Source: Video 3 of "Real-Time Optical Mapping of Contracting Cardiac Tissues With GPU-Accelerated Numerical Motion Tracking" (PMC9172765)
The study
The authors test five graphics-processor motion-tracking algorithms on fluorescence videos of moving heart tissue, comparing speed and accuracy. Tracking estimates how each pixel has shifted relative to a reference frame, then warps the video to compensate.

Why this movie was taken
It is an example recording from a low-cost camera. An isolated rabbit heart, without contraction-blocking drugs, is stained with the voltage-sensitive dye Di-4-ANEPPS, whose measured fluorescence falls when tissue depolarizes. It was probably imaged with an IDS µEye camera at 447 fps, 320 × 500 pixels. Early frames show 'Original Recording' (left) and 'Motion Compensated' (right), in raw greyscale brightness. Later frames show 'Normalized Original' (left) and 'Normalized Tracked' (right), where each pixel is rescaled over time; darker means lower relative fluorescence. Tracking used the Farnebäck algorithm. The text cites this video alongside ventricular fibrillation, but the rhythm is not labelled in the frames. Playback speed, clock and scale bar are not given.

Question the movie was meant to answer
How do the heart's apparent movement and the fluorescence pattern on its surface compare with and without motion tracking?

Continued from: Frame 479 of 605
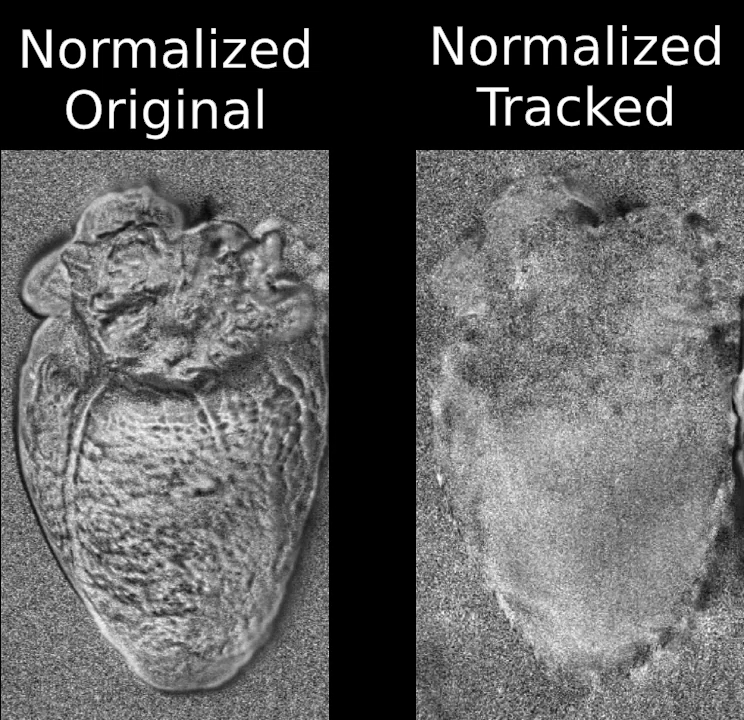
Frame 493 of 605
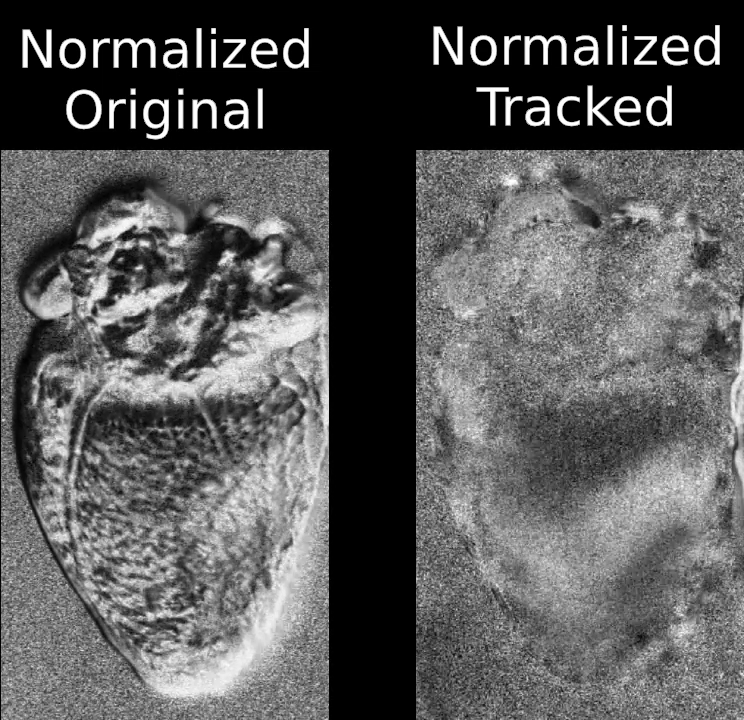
The ventricles fire again along nearly the same path. In the tracked view, basal and central wall beside the coronary vessel darkens first, a little under 60 ms after the previous entry at one exposure per frame, so the cycle is holding steady. The margin beyond the vessel darkens at about the same time and soon brightens. The wave then crosses the base, leaving the familiar diagonal, repolarized corridor. The apex dims before the opposite lower-wall band appears, which fits a wave curling round the corridor, though a separate breakthrough remains possible.

The central atria and appendage dim slightly and then brighten, but the opposite lobes do not join in and the change follows the heart's displacement. A full atrial activation like that of frame 439 is therefore unlikely here.

In the untracked view, the base first stays shifted toward the great vessels, then moves apexward as atrial texture rearranges. Atrial shortening alone cannot easily explain this reversal; ventricular force or recoil probably contributes. The corridor's edge shows through, but motion deepens the dark basal band and exaggerates the depolarization there.

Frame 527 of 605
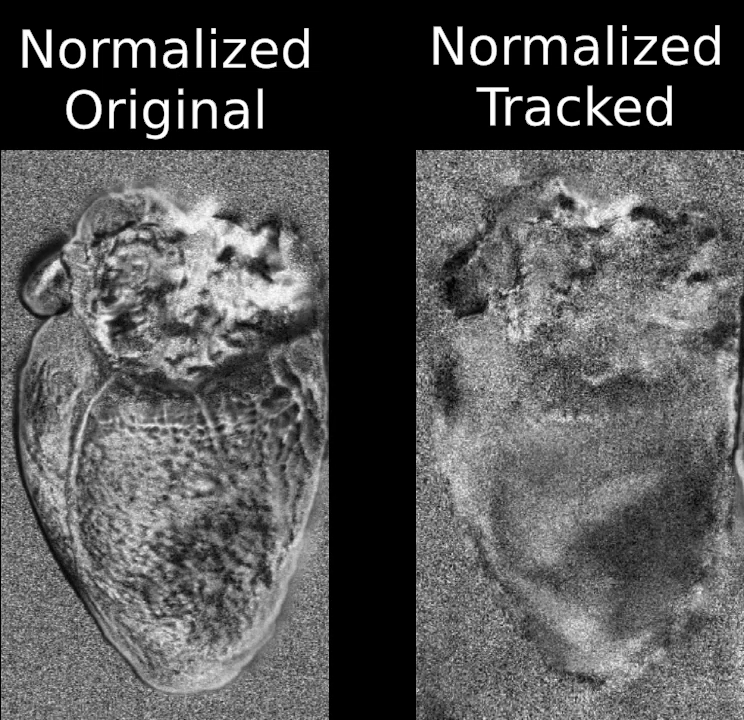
The ventricles complete another turn: one wave clears and the next follows nearly the same route about 60 ms later, at one exposure per frame. In the tracked view, the central wall recovers first while depolarization fills the former corridor and the opposite lower wall, which recover later. A small dark spot then appears near the base beside the coronary vessel and widens across the base and centre. The opposite lower band returns while the apex is still bright, so curling around the apex looks less likely on this turn; separate breakthrough or arrival from the hidden side fits better.

The atria fire too, first near the great vessels, then across the central and opposite lobes, with the appendage last. This repeats the order of frames 439–451, suggesting a recurring source or route.

In the untracked view, the dark basal band fades before this atrial wave, again implicating ventricular force or recoil. Atrial deformation and a darker groove follow, as expected from atrial contraction. The tracked atria's sharp-edged patches now probably include tracking error.

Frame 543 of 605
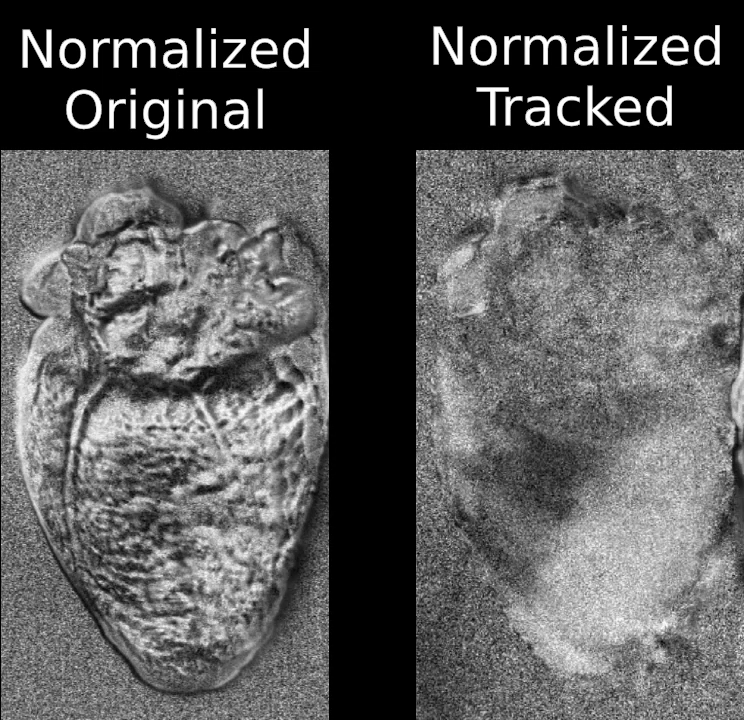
The ventricles finish one wave and start the next from the margin beyond the coronary vessel, near the base. In the tracked view, a dark patch there grows inward, then thins and turns faint as it crosses the vessel. Darkness then strengthens in the central wall and lower margin and spreads across the base. If each frame is one exposure, this journey takes nearly 30 ms and its last step is much faster, perhaps because the front crept through incompletely recovered muscle; a deeper route with a new breakthrough is also possible. The margin fired first near frame 427 too, but with apical activity preceding it, so the entry keeps varying.

Meanwhile the opposite lower wall recovers from its outer side inward. The former corridor's edge, excited late, recovers last, leaving a broad region ready to be excited again.

The appendage brightens, probably repolarizing. In the untracked view its outer rim brightens, as if relaxing outward, while the groove darkens and the base brightens. The base therefore appears to move toward the great vessels without fresh atrial shortening, again implicating ventricular force or recoil. This displacement breaks the new depolarized area into streaks.

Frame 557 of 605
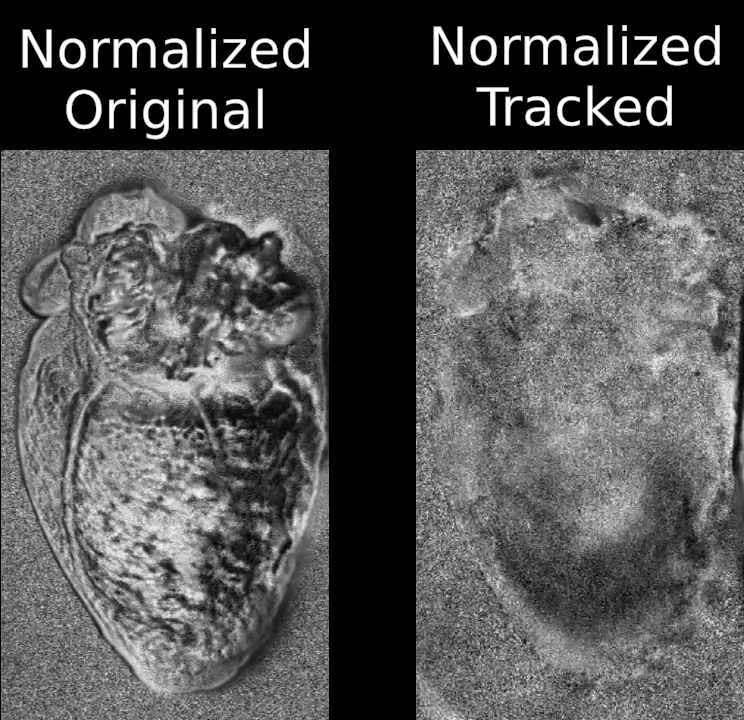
The ventricular wave now sweeps around the lower heart as a curved front. In the tracked view, depolarization spreads from the central wall toward the apex and back over the margin beyond the coronary vessel, which had brightened after firing first. The apex darkens early, then joins the activity on the vessel's side into a crescent that extends up the opposite lower wall. The corridor shrinks to an island of repolarized muscle, fading last, while the base and centre recover behind the front. At one exposure per frame this takes about 31 ms.

No separate opposite band comes first this time, so curling around the apex again looks likely, although early apical darkness leaves a second breakthrough possible. The pathway resembles partial rotation, but no full circuit is visible, and the island closes instead of persisting as a core.

In the untracked view, the groove brightens and the ventricular base darkens, as expected from movement toward the apex. That dark basal band mimics depolarization where tracked muscle has recovered, while displaced texture breaks up the crescent.

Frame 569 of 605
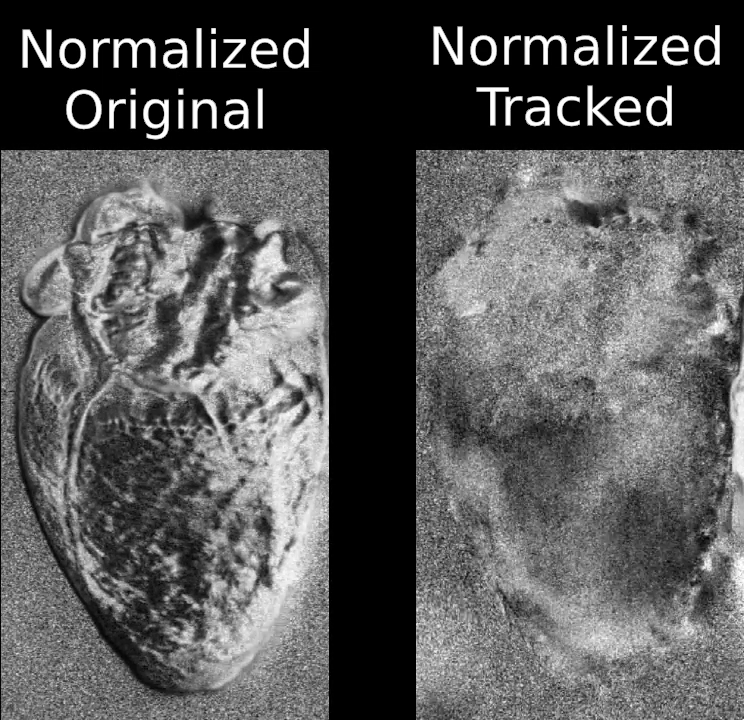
The ventricles start another wave before the last has fully recovered, and for once the two appear connected. In the tracked view, the crescent fades first at the apex and on the coronary vessel's side, while depolarization persists on the opposite lower wall, where the island closes. A faint dark bridge then runs from this late patch to the lower wall beside the vessel. Darkness strengthens there and spreads up the central wall to the base and margin as the late patch begins to fade.

At one exposure per frame, the central wall fires about 60 ms after its previous activation, so the cycle is unchanged although this wave climbs from below instead of beginning near the base. It is the best sign so far that late-excited tissue re-excites recovered neighbours, as in re-entry, though a breakthrough from deeper muscle could look the same.

The untracked heart swings away from the appendage's side, darkening one border and brightening the other. This exaggerates the new central depolarization and hides much of the opposite patch.

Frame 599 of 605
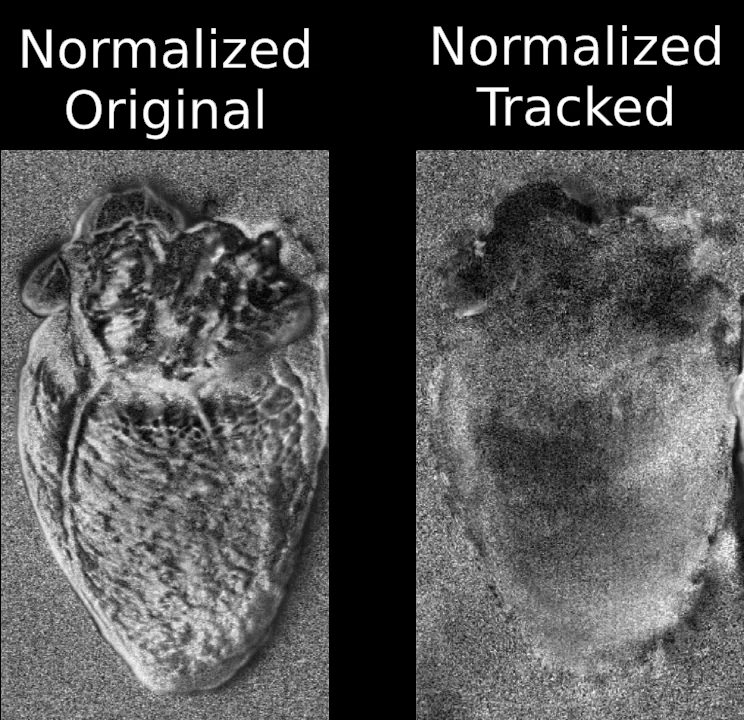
The ventricles are driven from below this time: the base-and-centre wave fades as a new one starts low on the wall and climbs. In the tracked view, a patch near the apex on the opposite lower wall darkens, joins activity on the coronary vessel's margin in a crescent, then advances into the recovered centre while the apex and opposite wall brighten behind it. At one exposure per frame, the central wall fires again after roughly 60 ms. Similar timing by a reversed route supports fibrillation over one fixed circuit, although the rhythm remains unproven.

The atria darken within about 11 ms, first near the great vessels and then in the central and opposite lobes, with the appendage beginning to dim. This comes about 180 ms after the broad atrial activation that preceded frame 527, matching the spacing of the earlier ones, so a regular atrial source is likely. Darkening in both views supports depolarization.

In the untracked view, atrial texture rearranges and the groove brightens before this activation, so ventricular force or recoil probably moves the atria passively. The basal band again falsely suggests depolarization, while muscle texture now masks most of the central wave.

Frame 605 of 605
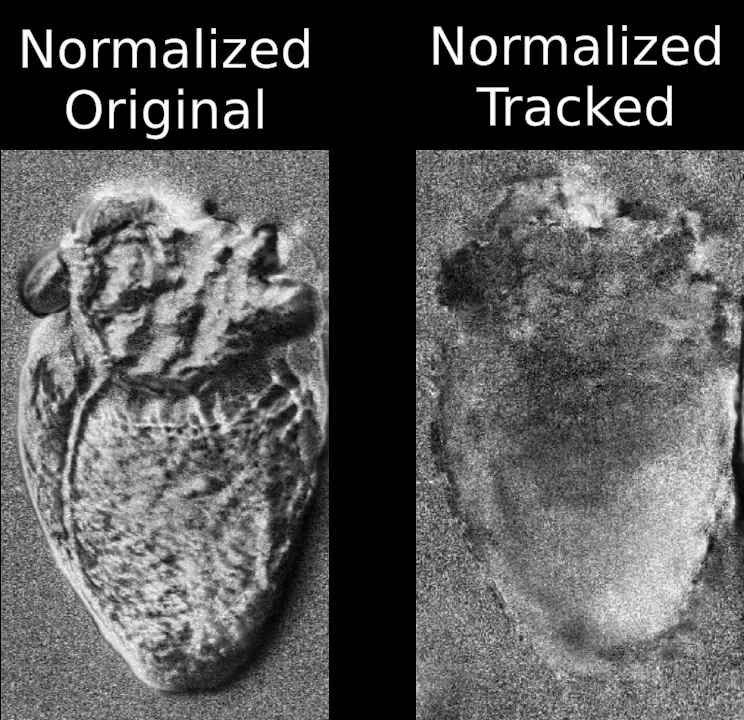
The ventricular wave climbs to the base and leaves recovering muscle behind it. In the tracked view, darkness shifts from the central wall toward the base while the opposite lower wall brightens as it repolarizes. A small dim area emerges near the apex, possibly the next wave, but the recording ends before it can spread, so the rhythm remains unproven, with fibrillation likely.

The atria pass from excitation to probable contraction. Their central and opposite lobes brighten while the appendage darkens further, so it again peaks late. About 13 ms, at one exposure per frame, is short for atrial recovery, so imperfect tracking probably adds to the brightening.

In the untracked view, the ventricular base brightens and the groove darkens, as the base moves toward the great vessels. Atrial shortening could add to this just after the atria activate, but the base has repeatedly made the same movement without them, so ventricular force or recoil is probably the main cause. That movement hides the wave's arrival at the base, which only tracking makes readable.

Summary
An isolated rabbit heart propagates depolarization from myocyte to myocyte, and calcium release turns each wave into force. Di-4-ANEPPS reports depolarization as lower fluorescence; without a contraction blocker, the muscle moves as well. Times assume one exposure per frame at 447 fps, which is unconfirmed.

The two sections show the same 0.67 s: raw frames 1–301 replay as normalized frames 305–605. In the raw section the ventricular base and atria shifted out and back about 16 times a second while the ventricular outline barely changed. In the tracked section the central ventricle fired 11 times, every 61 ± 2 ms, with repolarization between waves, as near frame 451. Several waves left the same diagonal corridor until last (439, 463, 493, 527). Later ones curved around the lower heart (557) or climbed from below (569, 599–605). The atria activated broadly only four times, about 180 ms apart. The ventricular rate matches fibrillation in other contracting rabbit hearts, 15 ± 4 per second (PMC7264405), and the route changes. Its steadiness suggests an organized source, perhaps re-entry, but no full circuit was visible and the rhythm remains unproven.

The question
Tracking makes ventricular waves readable that movement hides or distorts. In the raw section, landmark shifts of up to about 2% of the heart's length fell to under 0.5% after compensation. At frame 337 the untracked ventricle shows displaced muscle texture, whereas the tracked wall is smooth and largely repolarized. At 605 only the tracked view clearly separates the depolarized centre and base from the recovering lower wall. False basal depolarization appears untracked at 427 and 557. Movement does not always hide the pattern: at 527 both views show the opposite lower-wall patch.

The movie answers the visual comparison clearly but accuracy only partly. No independent voltage record is shown, and tracking fails at edges and probably among atrial folds. The appendage also dims in step with its own displacement (315, 407), probably because tracking cannot remove lighting changes on moving tissue.

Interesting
First, the diagonal corridor is repeatedly excited last. Fibre direction, slow recovery or a recurring wave source could steer waves this way. I am fairly confident of the repetition but not the cause. Mapping the whole surface, pacing from several sites and then tracing fibres would separate these.

Second, if the timing holds, the atria fire regularly at about 5.6 per second. Sinus rhythm was slower than pacing rates near 2.5 per second in other isolated rabbit hearts (PMC5400084). Each time they start near the great vessels, and the appendage peaks late. They fire about once per three ventricular cycles, but their timing drifts slightly against the ventricles, which suggests an independent atrial tachyarrhythmia; retrograde conduction is not excluded by four events. Atrial and ventricular electrograms, then atrioventricular-node ablation, would test it.

Third, two movements can be told apart. The base moves toward and away from the great vessels about once per ventricular wave, often without atrial firing, which points to ventricular force and recoil. The opposite atrial lobes are drawn toward the great vessels 20–30 ms after broad atrial activations (near 371, 447, 529), which fits atrial contraction. I am fairly sure of the timing but not the forces. Ultrasound strain with electrograms, before and after selective atrial pacing, could separate them.

